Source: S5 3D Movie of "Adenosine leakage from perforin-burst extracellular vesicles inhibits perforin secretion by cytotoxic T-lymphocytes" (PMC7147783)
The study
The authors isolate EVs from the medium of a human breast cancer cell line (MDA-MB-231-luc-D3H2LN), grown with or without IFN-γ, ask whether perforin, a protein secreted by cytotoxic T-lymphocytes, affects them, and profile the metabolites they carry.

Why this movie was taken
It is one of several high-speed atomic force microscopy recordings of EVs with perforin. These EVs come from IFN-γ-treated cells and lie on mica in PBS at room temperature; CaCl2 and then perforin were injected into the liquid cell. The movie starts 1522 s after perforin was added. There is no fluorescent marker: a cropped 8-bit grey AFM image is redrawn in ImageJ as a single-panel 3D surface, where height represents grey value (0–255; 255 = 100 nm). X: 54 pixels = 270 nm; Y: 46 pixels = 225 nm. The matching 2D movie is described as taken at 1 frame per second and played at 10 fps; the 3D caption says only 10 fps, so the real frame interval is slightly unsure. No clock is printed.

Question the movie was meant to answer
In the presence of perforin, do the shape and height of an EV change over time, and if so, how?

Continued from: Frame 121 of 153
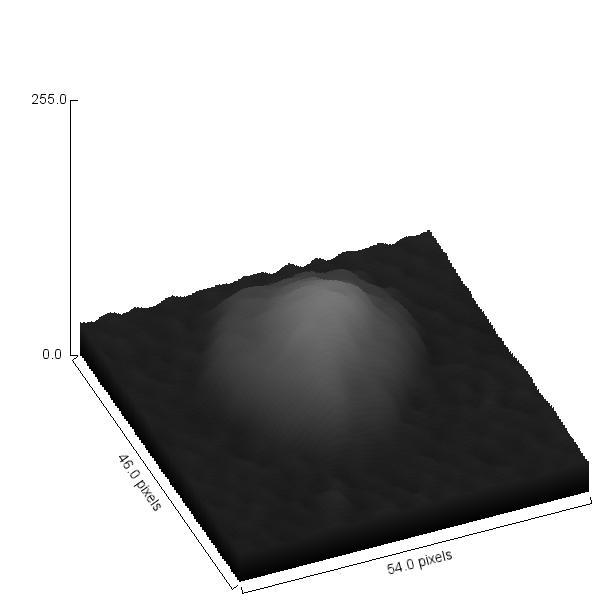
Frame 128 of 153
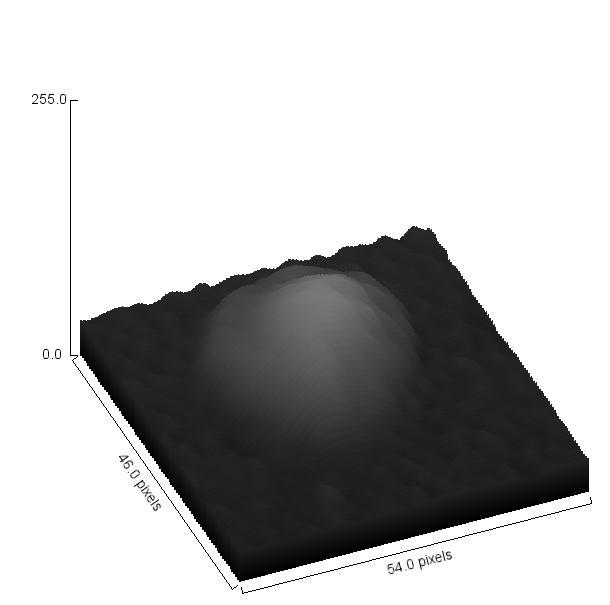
The vesicle keeps its height and volume over these seven frames, about 7 s at the stated rate, so the remaining contents and membrane stiffness still balance adhesion to the mica. The summit ends about 1 nm higher, but the mica rises by about the same amount, and the base does not spread. If perforin has opened pores, the sac is not visibly emptying through them now.

The low shelf behind the crown remains in every scan and stands slightly clearer in the last two, continuing as a ledge down one flank, much as it did earlier. Its persistence supports a lasting two-part shape, with flattened margin on the rear and sides and a taller centre propped by remaining fluid or firmer cargo, although repeated tip lag or deformation on the far side could also exaggerate it. The near-slope crease instead sharpens and softens between scans and ends faint, so I gave it too much weight as a lasting feature. The particle in front stays adsorbed.

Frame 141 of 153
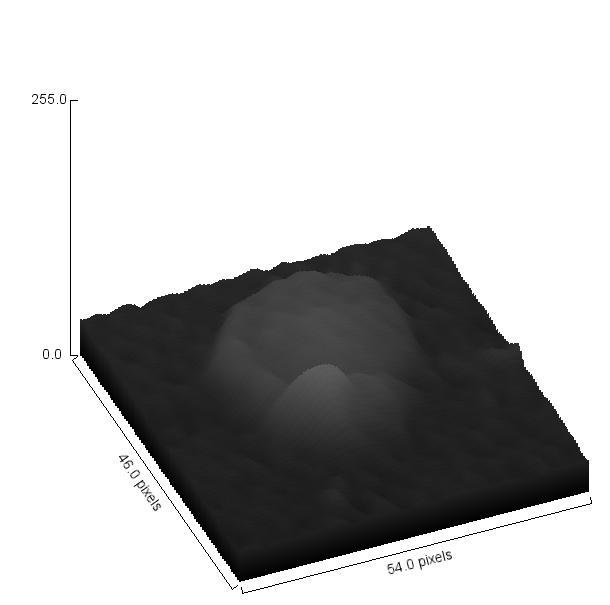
The vesicle collapses suddenly. It still stood as a full dome about 33 nm high in the frame just before, about 1 s earlier at the stated rate. Most of its footprint is now a low, fairly even plateau about 12-15 nm above the mica, without spreading. That thickness suits two membranes nearly in contact, with some residual protein.

The peak in front is probably not a new bud. It keeps the old front slope and ends sharply along one scan line, so the dome gave way mid-scan, before the rear was recorded. A low deposit about 5 nm high also appears on the mica at the edge of the view, close to that line.

The wider, uncropped recording shows that something solid left too. At the same scan line, a compact body nearly 30 nm high appears on bare mica about 400 nm away, where nothing lay one frame before. Its apparent volume is roughly 70% of what the vesicle lost, so it is probably expelled firm cargo or a torn-off, resealed piece of vesicle rather than fluid alone; chance landing of another vesicle is less likely. Perforin damage could have weakened the sac, but the tip could have burst it or dragged its contents along the scan direction. No pore is resolved, and the next scan must show whether the flattening persists.

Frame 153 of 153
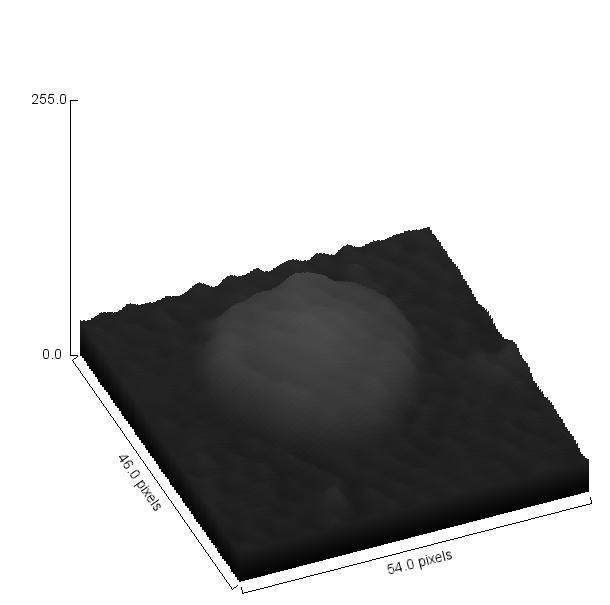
The vesicle has genuinely collapsed. The leftover front peak is gone in the very next scan, and for the remaining 11 s or so at the stated rate the sac stays a low, gently rounded disc about 12-16 nm above the mica. Such persistence, with the particle in front still tracked normally, makes lost tracking or elastic compression unlikely. It also confirms that the peak was only the part scanned before the membrane gave way. The low deposit on the mica at the edge of the view remains too, so it is real adsorbed material rather than a scan step.

With its footprint only slightly reduced, the sac has lost nearly half the apparent volume it had just before, or almost 60% of its starting volume, and it shows no refilling. Adhesion now probably presses the two membranes together over residual protein; a single spread bilayer would be thinner. The disc is about as high as the flattened margin that ringed the taller centre beforehand, so what vanished is mainly that centre. Together with the compact body that appeared nearby at the collapse, this revives my firmer-core idea: part of what propped the dome may have been solid cargo or an inner vesicle, expelled along with fluid.

So this vesicle held a dome for over two minutes of recording, shrinking in small steps, then failed abruptly. Perforin pores weakening the membrane would fit, but no pore is resolved, and repeated tip tapping could have caused or triggered the rupture.

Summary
An extracellular vesicle is a fluid-filled, protein-studded bilayer sac. On mica, adhesion pulls it flat while trapped contents and membrane stiffness resist. In other work, perforin binds membranes through its C2 domain when Ca2+ is present, and prepores insert to form arc- or ring-shaped pores (PMC8704153).

When recording began, 1522 s after perforin, this vesicle was a dome about 42 nm above the mica. At the stated 1 frame per second it held that height for about 37 s. It then lost height in two short steps, to about 38 nm near 38-43 s and to 35 nm near 70 s, and settled at 33-34 nm. Its apparent volume fell by about 23% overall, and a low rim 9-17 nm high widened around its rear and sides. The ridge seen behind the crown is this rim. At about 140 s (about 1660 s after perforin) the dome gave way within one scan, leaving a disc about 12-16 nm high that did not spread or refill by the end, 12 s later. In the uncropped recording, a compact body nearly 30 nm high appeared about 400 nm away at the same scan line.

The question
Yes: with perforin present, this vesicle's shape and height both changed. It shrank in small steps (frames 38-43 and 69-71), stayed broadly level, then collapsed from dome to disc (frame 141, confirmed to frame 153).

It does not show that perforin caused the change. No pore is resolved, the first 25 minutes are missing, and the tip may have contributed. In the study's control recording, with CaCl2 but no perforin, three vesicles from untreated cells did not burst over about five minutes. Their summits still sank, the tallest from about 55 to 34 nm, without loss of apparent volume. Slow sinking alone is therefore not evidence of perforin; volume loss and collapse are what distinguish this vesicle. A neighbour about 42 nm high in the same perforin-treated field kept its height, so general scanning drift does not explain the loss. Vesicles from IFN-γ-treated cells without perforin, at equal force, are still needed.

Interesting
1. The vesicle lost volume in steps before failing. Brief leaks that pause or reseal might have weakened it. I am confident of the steps and collapse, unsure of the link to perforin. An encapsulated dye tracked alongside height, with and without Ca2+ and at several tip forces, would test it.

2. The collapse seems to have released a solid body. Its apparent volume is roughly 70% of what the vesicle lost, so the dome may have held firm cargo or an inner vesicle, or a piece may have torn off and resealed. The timing is clear; the identity is a guess, the tip may have carried the body, and chance arrival cannot be excluded. Force indentation, or cryo-electron microscopy of the same preparation, could look for internal structures.

3. The margin flattened before the centre failed, to about the height of the final disc. Adhesion may press slack membrane down from the edge inward. My confidence is moderate, because tip deformation could exaggerate the rim on one side. Reversing the scan direction and comparing many vesicles that do or do not burst would test whether rim widening predicts collapse.

